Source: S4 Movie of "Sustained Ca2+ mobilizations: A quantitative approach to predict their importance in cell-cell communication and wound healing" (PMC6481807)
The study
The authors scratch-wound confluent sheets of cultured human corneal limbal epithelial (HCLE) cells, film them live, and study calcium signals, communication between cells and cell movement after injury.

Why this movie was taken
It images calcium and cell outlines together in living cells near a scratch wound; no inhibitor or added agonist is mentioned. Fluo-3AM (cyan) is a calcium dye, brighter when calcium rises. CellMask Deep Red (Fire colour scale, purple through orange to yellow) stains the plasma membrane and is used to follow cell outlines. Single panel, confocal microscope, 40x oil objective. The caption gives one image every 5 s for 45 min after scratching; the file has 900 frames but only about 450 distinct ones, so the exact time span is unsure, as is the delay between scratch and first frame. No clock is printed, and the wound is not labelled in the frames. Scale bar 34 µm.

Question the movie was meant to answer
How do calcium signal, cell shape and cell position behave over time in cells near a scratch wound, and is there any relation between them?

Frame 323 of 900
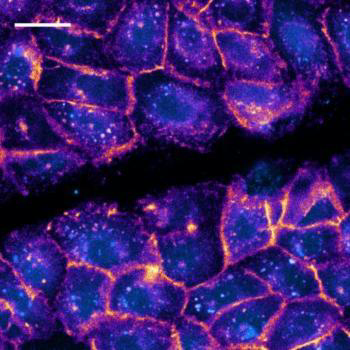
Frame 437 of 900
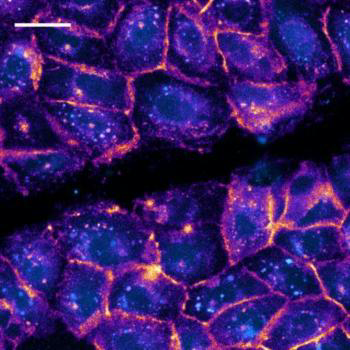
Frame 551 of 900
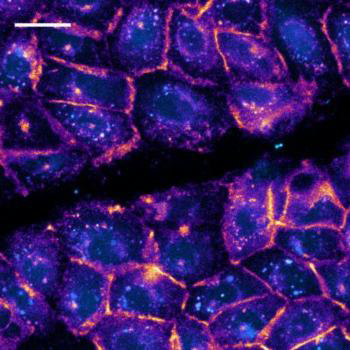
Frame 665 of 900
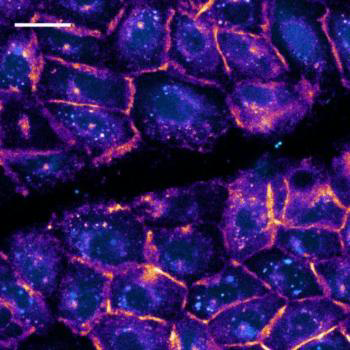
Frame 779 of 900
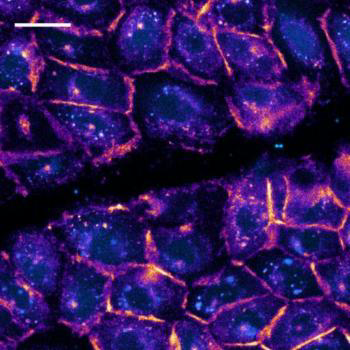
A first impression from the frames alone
Late onset calcium oscillator that briefly shares its rhythm with one neighbour, then loses it. Seen, from the notes' denser frames: Fluo-3 spikes every 30-55 s with shrinking amplitude, starting many minutes into the movie. The companion matches about four cycles, then fires less often and out of step. The rest of the sheet shows no such rhythm. Known: near-wound HCLE clusters can fire repeatedly through P2X7 and pannexin-1, usually over minutes. Inference: two independent oscillators may be entrained for a while by a local cue such as ATP and released as it fades. A chance match over four cycles remains possible.

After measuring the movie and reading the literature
Two wound-edge cells pulse together, then drift apart
Late in the movie two neighbouring wound-edge cells start pulsing with calcium at nearly the same moment; the first four pulses of one match the other's and its last three do not, but with one pair this cannot be told from a shared start or from chance.

What fails comes first. The claim that two cells are entrained and then released rests on 1 pair. It needs a match better than surrogates, repeats, and a coupling block. The match is borderline and post hoc, repeats were not found, and no block can be run on these files.

The pulses themselves are real. A cell at the right frame edge, quiet since early in the movie, begins at file frame 433 and gives 21 detected events. Its neighbour, seen through a dark oval that is probably a nucleus, gives seven, from 437 to 567. Pulses present in only one of them stop at a boundary near x = 326; drift, focus and splicing do not explain them.

Four of the neighbour's seven peaks, the first four, fall within one distinct frame of the oscillator's; the last three do not. Mean-lag tests on those four give p = 0.045 and 0.025 by peak, but 0.28 and 0.13 by onset, and all seven give 0.13-0.16. Four of four matches arise in 5.1% of random-phase runs and 6.3% of runs with a shared start and the neighbour's own slowing; the whole pattern, match then mismatch, in 1.8% of the latter. So neither entrainment nor a shared start is established. What is seen is a near-simultaneous start and intervals that stretch 6, 7, 9, 10, 17, 16 frames in one cell and not in the other. I favour, weakly, ordinary near-wound activation followed by one cell slowing to a stop. ATP, P2X7, pannexin-1 and off-frame cells are untested here.

In S1, near neighbours coincide more than distant ones (30% against 2-3% of pairs significant), but clear lock-then-release appears in 1 of 17 testable pairs, and in 0 of 14 in S3. Late starters do not begin together more than chance: 1 of 15 neighbour pairs and 0 of 7.

Two details of the first reading need correction. Only the oscillator's pulses shrink, after about frame 553, while membrane stain moves over that region. '30-55 s' assumes 5 s per distinct frame; the paper's timed panels of this field suggest about 1-3 min per cycle, although its Methods say 5 s.

The source paper already reports correlated events between neighbouring wound-edge cells, scored within 30 s, with synchrony falling over time, and its kymographs show late starters and partly shared events. Fig 4 shows this field but not this episode. Later work describes repeating signals in small near-wound groups. What is left as new is the timing of one pair. A wider, faster recording with apyrase or a P2X7 or pannexin-1 blocker would be needed.

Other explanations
1. True entrainment for about four cycles, then release (about 25%). For: 4 of 4 lags within 1 frame; mean-lag p 0.045 (shifts) and 0.025 (random phase) by peaks. Against: by onset times p 0.28 and 0.13; window chosen after the fact; all 7 events p 0.13-0.16; 1 of 17 and 0 of 14 pairs elsewhere.
2. Independent cells, chance match (about 20%). For: A is so busy that a random B event lies about 2 frames from an A event; random phase gives 4 of 4 in 5%; co-onset not seen elsewhere. Against: coincident start after long silence, itself noticed post hoc.
3. Hidden driver (overlaps the best explanation): an off-frame neighbour, or the floating particle that arrived about frames 385-440 near (260-280, 140), 25-30 µm from B. Not testable: A is cut by the frame edge.
4. Bleed-through, overlap, drift or splice artefact (under 2%): excluded by one-cell-only events, the sharp boundary and stable registration.

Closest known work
Nearest: PMC6481807 (source, opened): same cells, wound and movie; correlated neighbours, late-starting cells, synchrony declining with time. Left as new: only the cycle-by-cycle timing of one pair, four matched pulses then three unmatched as one cell slows.
PMC10778404 (opened, passages): late response is a repeating pattern in discrete near-wound groups, via P2X7 and pannexin-1; no pair phase analysis found.
PMC9117764 (opened, passages): clusters are neighbours with temporally linked events; one neighbour joins only some events; ex vivo, near a nerve.
PMC6409003 (opened, passages): oscillations in wounded bovine corneal endothelium, frequency depends on ATP; during the initial wave.
PMC5317010 (opened, passages): local spikes in neighbouring cells of fly discs; coordination grows rather than dissolves.
PMC13244296 (search listing only, not opened): asynchronous calcium oscillations in MDCK sheets.

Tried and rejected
- Surrogates including the stray 267 event were uninformative; redone without it, then with B's own slowing and a shared start. That weakened my earlier view that a shared start fully accounts for the match.
- Co-onset of late starters in S1 and S3: not above chance (1 of 15, p 0.30; 0 of 7).
- Lock-then-release in S1 and S3: 1 of 17, 0 of 14.
- Bleed-through, drift, focus, repeated frames, particle as signal source: rejected. Relay from A to B: no consistent leader.
- Positive control: the coincidence method finds neighbour coupling in S1 (30% of 30 pairs at 14-30 px with p < .05, against 2-3% farther away) but not in S3 (4% of 92, against 6%). Pairs under 14 px may be the same cell twice. S1 was sampled at every third file frame, so short lags are blurred.
- Withdrawn: that B is certainly the 'active' partner outlined in Fig 4B.
- S5 and S6 are one image per 5 min, too slow to use as inhibitor controls.

